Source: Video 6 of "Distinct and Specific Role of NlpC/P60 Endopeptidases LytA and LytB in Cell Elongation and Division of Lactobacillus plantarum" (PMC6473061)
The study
L. plantarum is a rod-shaped, non-sporulating Gram-positive bacterium. The authors remove, singly or in pairs, its four NlpC/P60 endopeptidases (LytA, LytB, LytC, LytD), predicted to cut the peptide side chains of peptidoglycan, and examine growth and cell shape.

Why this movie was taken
It is one of two time-lapse examples ("Cell 1") of strain MCD20215. In this strain lytB is deleted and the chromosomal lytA is under a nisin-inducible promoter. The strain is obtained in the presence of nisin; here nisin is absent (N0), so LytA is expected to run down during filming. Time-lapse cells are on agarose pads containing MRS medium; the other time-lapses in the paper were at 30°C. Single panel, greyscale, apparently phase contrast (cells dark with bright halos), with no fluorescent marker. No clock or scale bar is visible in the frames seen, and the frame interval is not given. The file has 135 frames, only about 26 distinct, so many are repeats.

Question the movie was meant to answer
How do the shape, growth, division and arrangement of these cells change over time when LytB is missing and LytA is being depleted?

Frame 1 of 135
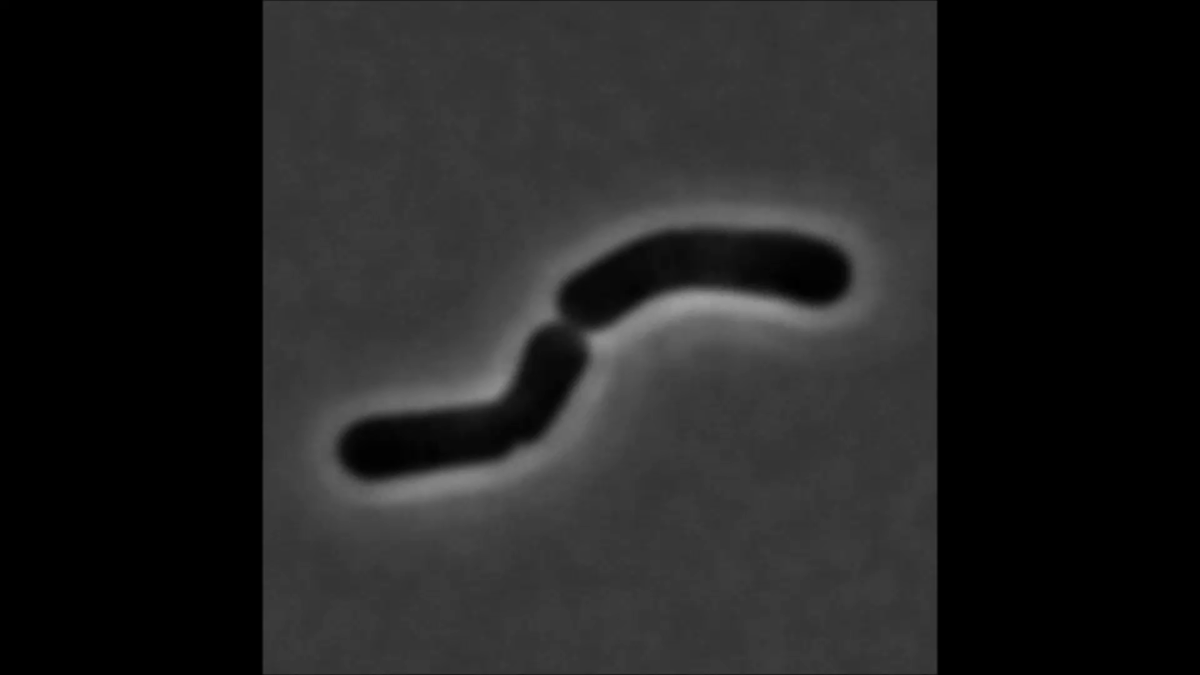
These Lactobacillus plantarum rods are held in shape by a thick peptidoglycan wall, glycan strands cross-linked by short peptides, that resists turgor. To grow, a rod must insert new wall and also cut old bonds so the wall can stretch. To divide, it builds a septum across the middle, which hydrolases then split so that the daughters come apart. LytA and LytB are predicted to cut the peptide side chains. Here LytB is absent and lytA is no longer induced, so growth and division should dilute or degrade whatever LytA remains, testing which steps depend on it.

At the start the cells still make recognisable rods: two elongated bodies with rounded poles, phase-dark, which indicates intact, dense cytoplasm. They meet end to end at a narrow junction, so septation there has finished or nearly so, though the poles remain in contact. Neither rod is straight or perfectly even: one curves gently, the other is kinked, with a small notch on the outer side of the bend, and each is up to a fifth slimmer around its bend than near its outer pole. The notch could be a new division site or locally uneven wall. The bends and tapers may reflect missing LytB or already falling LytA, but one frame without a control cannot say which. In companion movies, cells lacking only LytB start as straight rods, which favours LytA shortage.

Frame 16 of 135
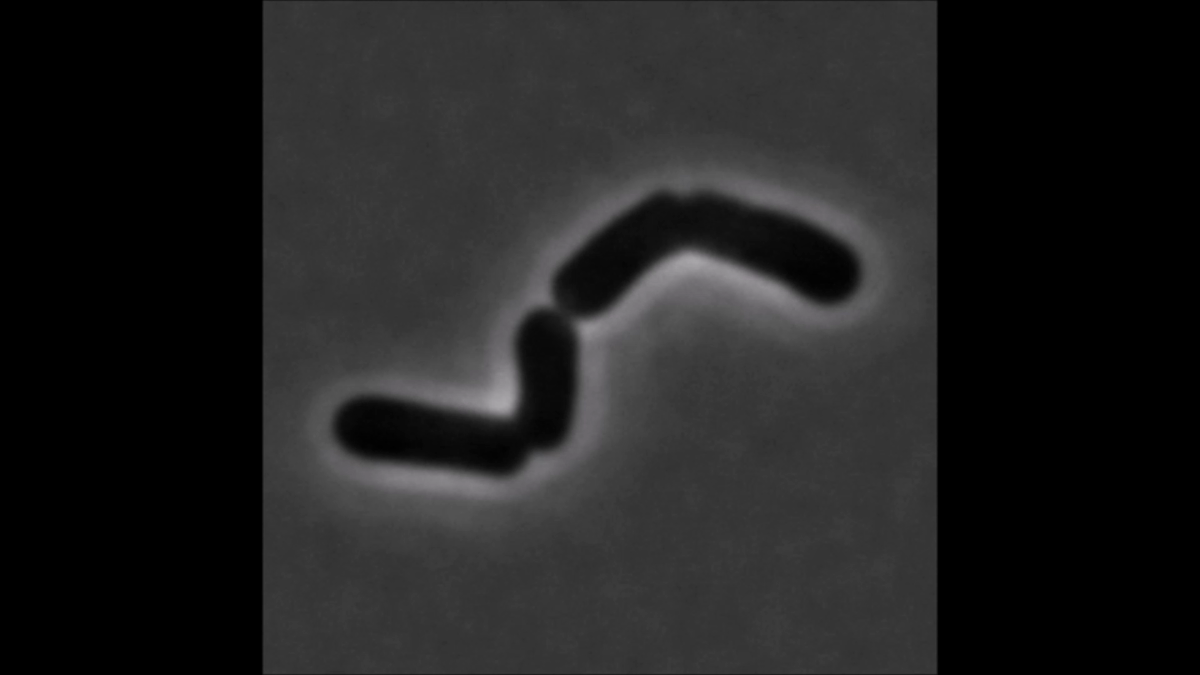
Both bodies keep growing and dividing, so wall synthesis and at least some wall cutting still work. Each lengthens slightly at nearly constant width, with no sign of lysis. In the lower rod, the notch flagged earlier deepens until two rounded shoulders face each other and the halves stand almost at right angles. That supports a division site rather than merely uneven wall. The upper rod now gains a similar notch at its bend, near mid-length.

Both notches open on the outer side of the bend while the inner side stays joined, so the daughters appear to hinge. Probably hydrolases open the wall around the septum unevenly, leaving the uncut side as the hinge; elongation against the agarose could also buckle the chain there. Residual LytA or another enzyme could be cutting: Acm2, a glucosaminidase, is known to separate L. plantarum daughters. The older end-to-end junction still holds, so the cells remain a chain.

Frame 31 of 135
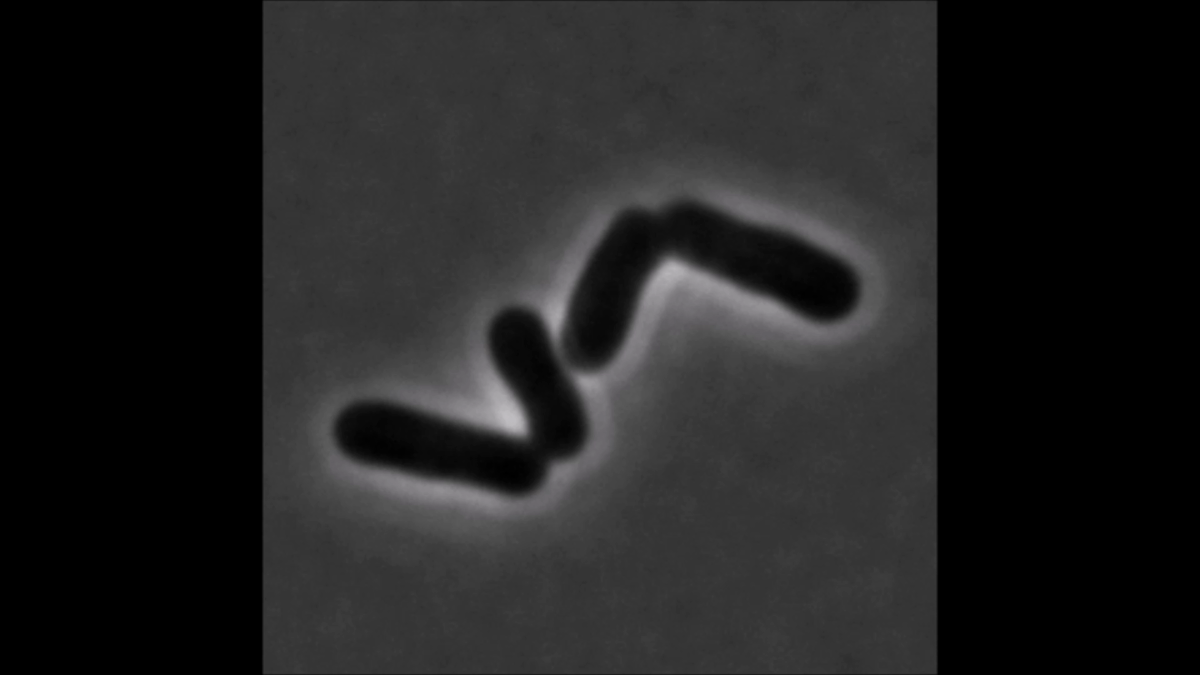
The oldest junction in the chain gives way: the two middle cells no longer meet pole to pole but have slid past each other and now lie obliquely side by side. Their last wall links must therefore have been weak or cut. Residual LytA, Acm2 or another hydrolase may have cut them; the movie cannot say which. Wild-type sisters in a companion movie slide alongside each other in the same way, so this step looks like ordinary separation rather than a defect.

The two younger division sites still hold and fold further. The lower sisters close from about a right angle to a sharp V of about 55°, while the upper pair bends to a right angle and its outer notch deepens into two rounded shoulders. This strengthens the hinge idea. The lower pair grows by about 10% and the upper pair by only about half that, so growth pushing against the pad and neighbours could drive some of the folding and sliding, but the upper pair folds with little elongation. Rod shape and dense cytoplasm persist, so LytA depletion has not visibly worsened shape yet.

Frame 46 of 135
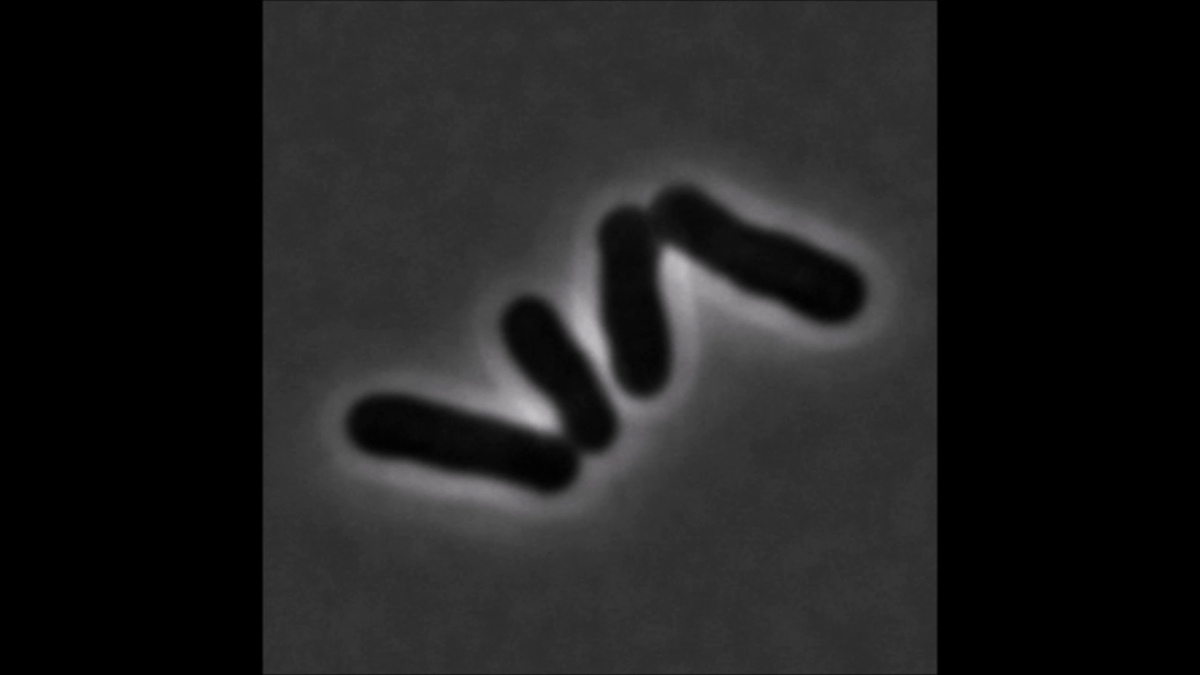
The upper sister pair now folds the way the lower pair did, turning the former chain into a zigzag of four rods. The upper inner daughter swings about its hinge, closing the angle from roughly 90° to a sharp V, while its free pole slides down the flank of the lower inner cell. The lower pair, already folded, closes only slightly.

At both hinges the outer notch deepens, leaving the sisters touching at a small corner of their poles. This fits continued one-sided opening of the septal wall, although phase contrast cannot tell a last wall link from simple contact. Each cell lengthens only a little, so elongation alone may not account for so large a swing; release of wall tension at the septum, or surface forces drawing neighbours alongside, could add to it.

Growth continues without lysis. The upper outer cell has a slightly wavy outline with a shallow waist, possibly an early division site or uneven wall, but all four remain rods, so LytA loss still shows no clear shape defect.

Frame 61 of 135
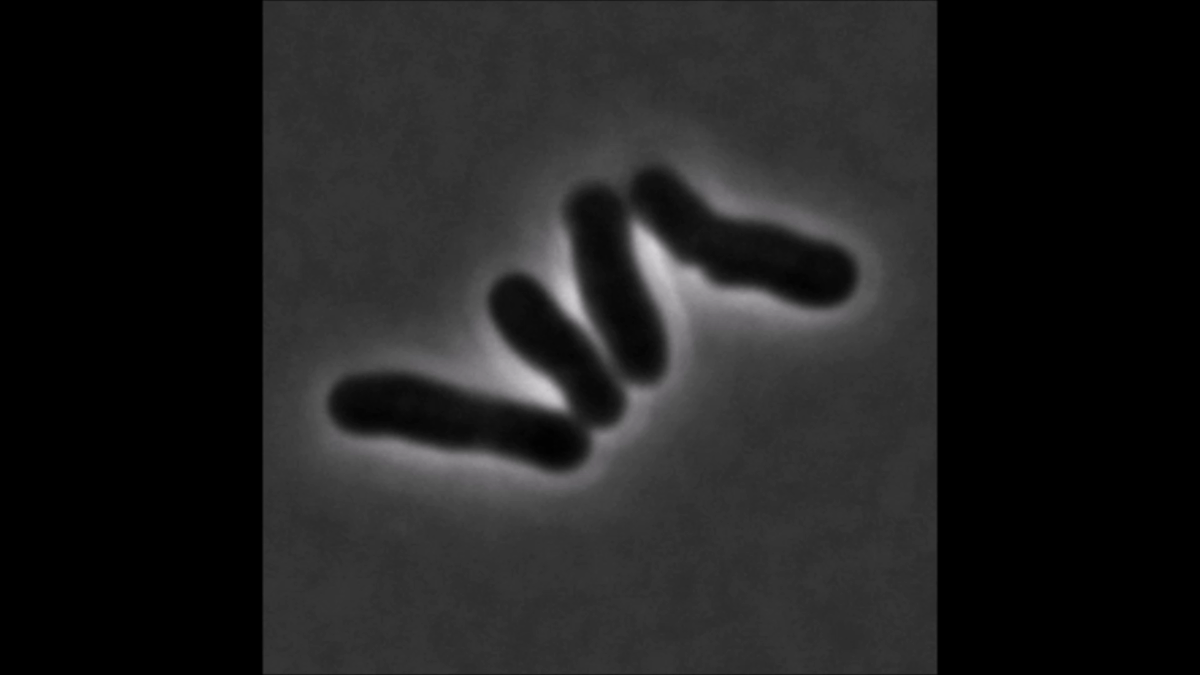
Growth has continued, and the upper outer cell now shows the clearest local wall irregularity so far. Its shallow waist becomes a kink of about 35°, with a small notch and a blunt bulge on the outer side of the bend. The notch repeats the geometry of the earlier division sites, which favours a new septum beginning to open on one side. However, the kink lies somewhat off mid-length, where a slimmer arm nearer the hinge meets a wider far arm. That step in width of about a fifth has been there since the start, so it is inherited rather than new, but patchy wall insertion or cutting as LytA runs down could still shape the kink. Phase contrast cannot show whether a septum is there.

Growth is uneven: both outer cells lengthen by about a tenth and the upper inner cell somewhat less, while the lower inner cell almost pauses, gaining only about 2%. The lower cells also become gently wavy. Both inner cells tilt further, closing their V angles modestly while sister poles stay touching or nearly so. Dense cytoplasm and the absence of lysis show that the walls still contain turgor, so any defect is one of local shape, not lost integrity.

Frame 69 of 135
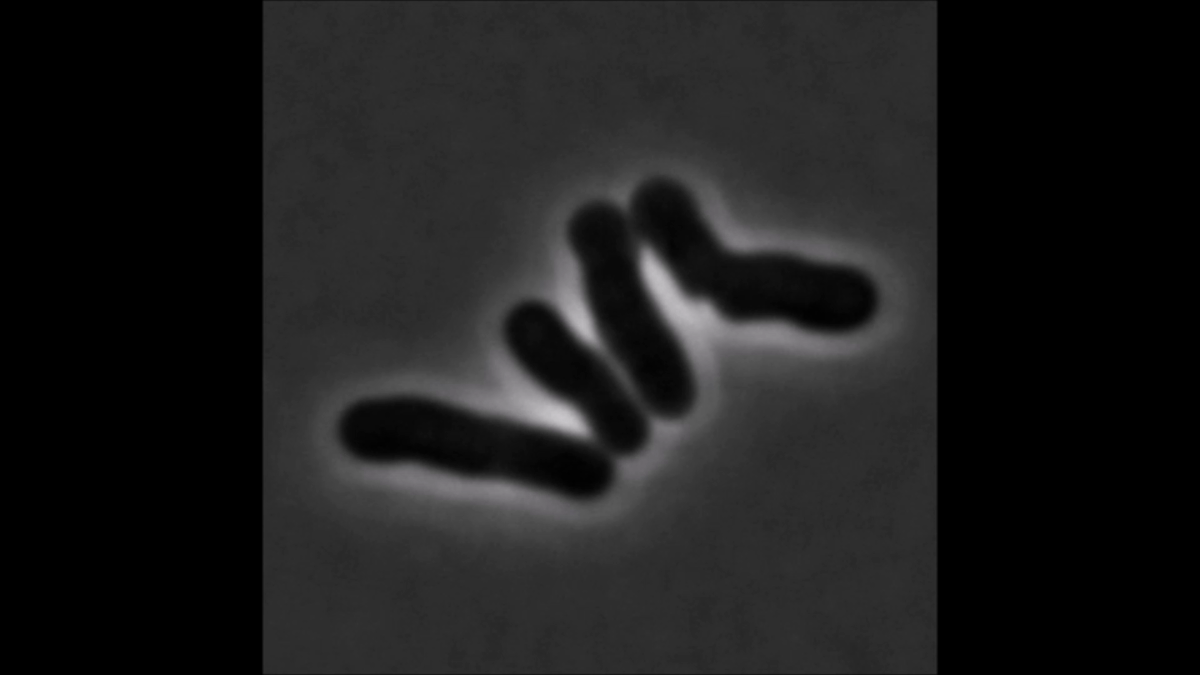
The upper outer cell now most likely has a septum beginning to split at its kink. The bend sharpens by roughly ten degrees, the notch on its outer side becomes a better-defined cleft between two shoulders, and the inner side stays continuous, as at both earlier hinges. If this is right, some septal cutting persists despite falling LytA, whether by remaining LytA or another hydrolase such as Acm2. The division site sits off mid-length, and the arm nearer the sister stays about a fifth slimmer than the far arm except at its free pole, which now looks slightly swollen. Wall expansion is therefore probably uneven as well.

The two upper cells lengthen most, by about a tenth, and the lower two by about half that; a small focus difference may exaggerate these gains. The lower inner cell has thus resumed growing after its near pause. The upper inner cell tilts toward its lower neighbour's axis while the kinking arm swings toward it, so the upper V narrows from about 40° to 30°. Elongation within this crowded group, plus hinge opening, could explain that. Cells remain dense and rod-like, with only mild waviness.

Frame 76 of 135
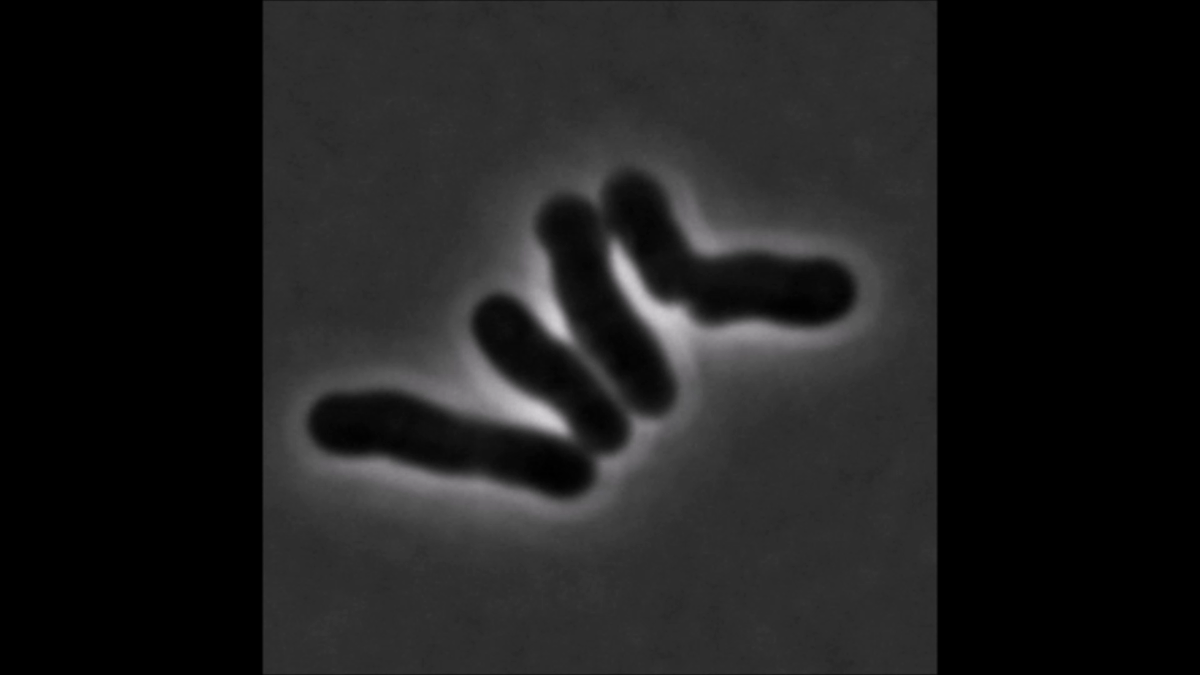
The upper outer cell's division site opens further, strengthening the septum reading. Its bend sharpens by about another ten degrees, and the cleft between the two shoulders deepens while the opposite side stays continuous. Repeating this one-sided opening in a new generation suggests that some septal cutting still works, though which hydrolase does it remains unknown. The near arm swings closer to the upper inner cell's axis, to within about 20°.

All four cells lengthen, by roughly 5% each, and the lower inner cell fully keeps pace, so its earlier near pause was not lasting arrest. It tilts slightly toward its sister, narrowing the lower V.

The walls are becoming less even: the lower outer cell is wavier, with a shallow, slightly paler mid-length waist that may be an early division site, and the upper inner cell has a slightly swollen hinge-side pole above a faint indentation. Falling LytA could make wall cutting patchy, but curvature and crowding could contribute. Dense cytoplasm and absence of lysis show the walls still hold turgor.

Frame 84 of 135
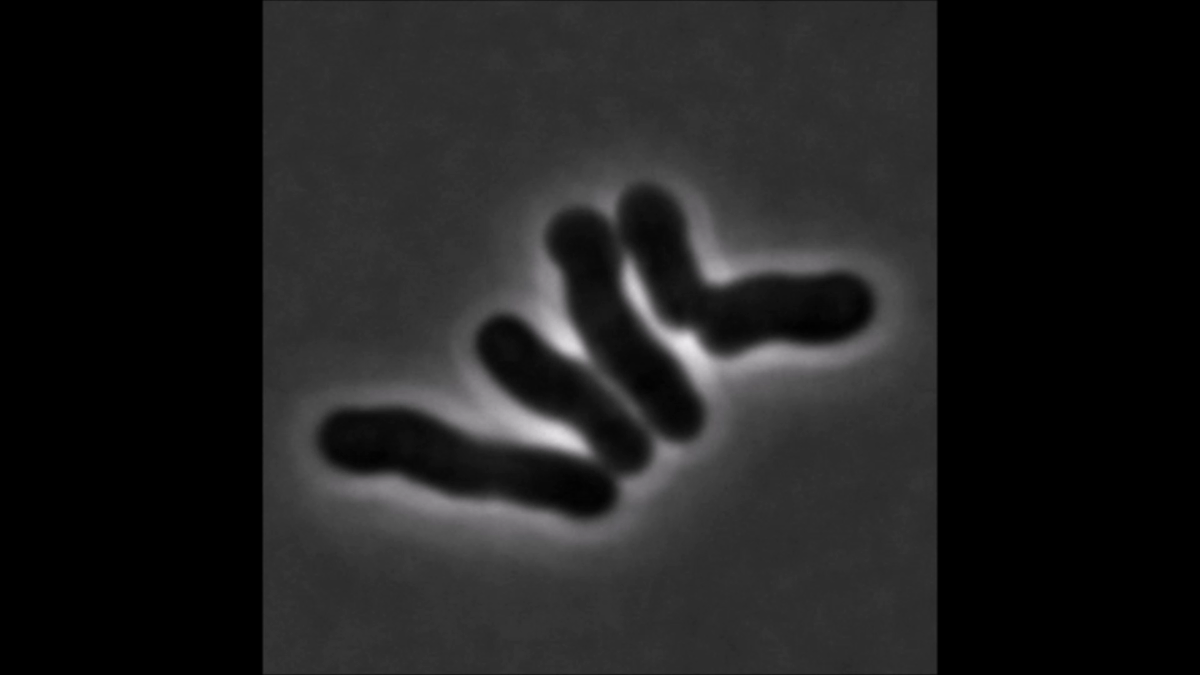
Wall cutting at the newest division site continues, but the rods are losing their even outline. The upper outer cell folds by another 10–15°, to a little over a right angle, and the cleft between its shoulders deepens while the opposite side stays joined. This further supports one-sided septal splitting by residual LytA or another hydrolase.

All the cells keep elongating, the upper inner one most (roughly 9%) and the lower outer one about half that. The upper inner cell's hinge-side pole now stands out as a rounded knob above a narrower neck. The arm facing it also has a broad free pole and tapers toward the new cleft. The lower cells grow more sinuous.

Sidewall expansion is probably becoming patchy as LytA falls, with some regions yielding to turgor more than others. The neck lies close to one pole, so a mid-cell septum is an unlikely explanation. A misplaced polar septum is possible, since septa are often misplaced in lytA mutants (PMC3533731), but none is visible, and crowding could accentuate the curves. No cell lyses, and the older sister poles still touch.

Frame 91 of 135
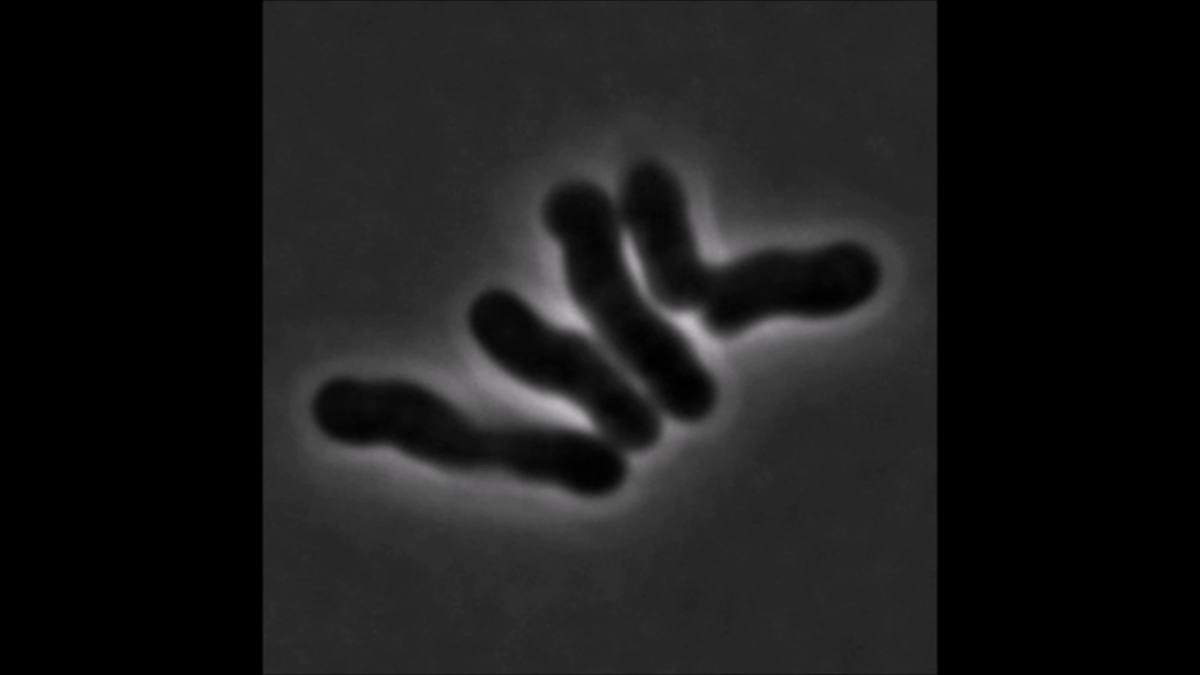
Division may be starting in a second lineage. The lower outer cell keeps a shallow mid-length waist crossed by a slightly paler band, which fits an early division site. The waist looks much narrower now, but the whole group is slightly out of focus and thin regions look slimmer everywhere, so little of that narrowing can be read as constriction. Locally uneven wall growth also remains possible.

The upper outer cell, further along, folds by only a few more degrees, to about 110°. Its shoulders are still parted by the cleft while a slim bridge joins the arms, consistent with slow, one-sided septal cutting.

All four cells elongate, by roughly 3–6%, so falling LytA has not stopped growth. Their sidewalls become less regular: the lower inner cell bulges toward its upper neighbour, and the upper inner cell's polar knob protrudes more to one side. Patchy wall yielding probably contributes, alongside crowding. The upper outer cell's near pole looks slimmer, again probably from focus. No cell lyses, and all remain dense.

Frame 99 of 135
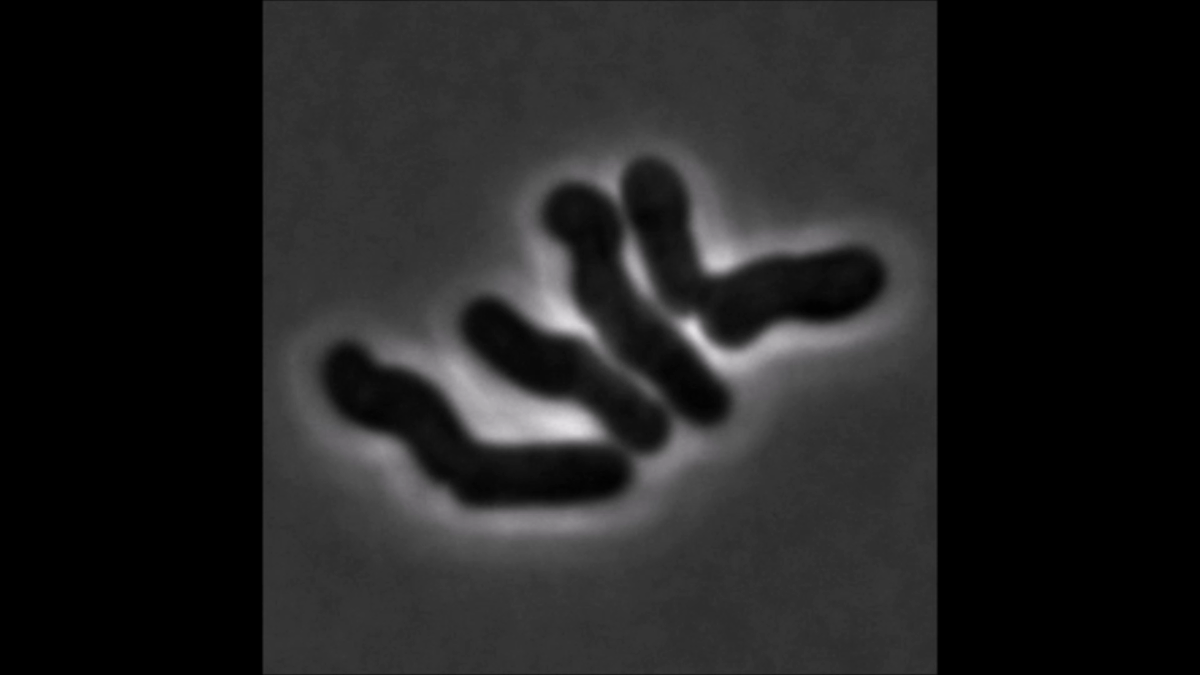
The lower outer cell now opens its division site abruptly, so a second lineage is splitting its septal wall despite falling LytA. The cell was only gently sinuous, but between two recorded images it folds by about 45° at mid-length, where the upper outer cell moved 4–13° per image and the first-generation pairs at most about 27°. A small stepped notch appears on the outer side of the bend while the inner side stays continuous. Slow wall cutting may have weakened the septum until stored stress, from turgor or constrained growth, made it give way; a long cell held against the agarose could also simply have unbuckled. Residual LytA or another hydrolase could have cut the wall. With one image step spanning the event, its true speed is unknown, and snap-like separation is rare in the Firmicutes surveyed (PMC4999543).

The upper outer cell changes less, its arms still bridged. Its near pole is broad and now paler than the neck behind it, which could mean that it tilts out of the focal plane or that its cytoplasm is less dense. Elsewhere width stays uneven: the upper inner cell keeps its knob and neck, and the lower inner cell bulges centrally beside a slimmer hinge-side half. Growth continues without lysis.

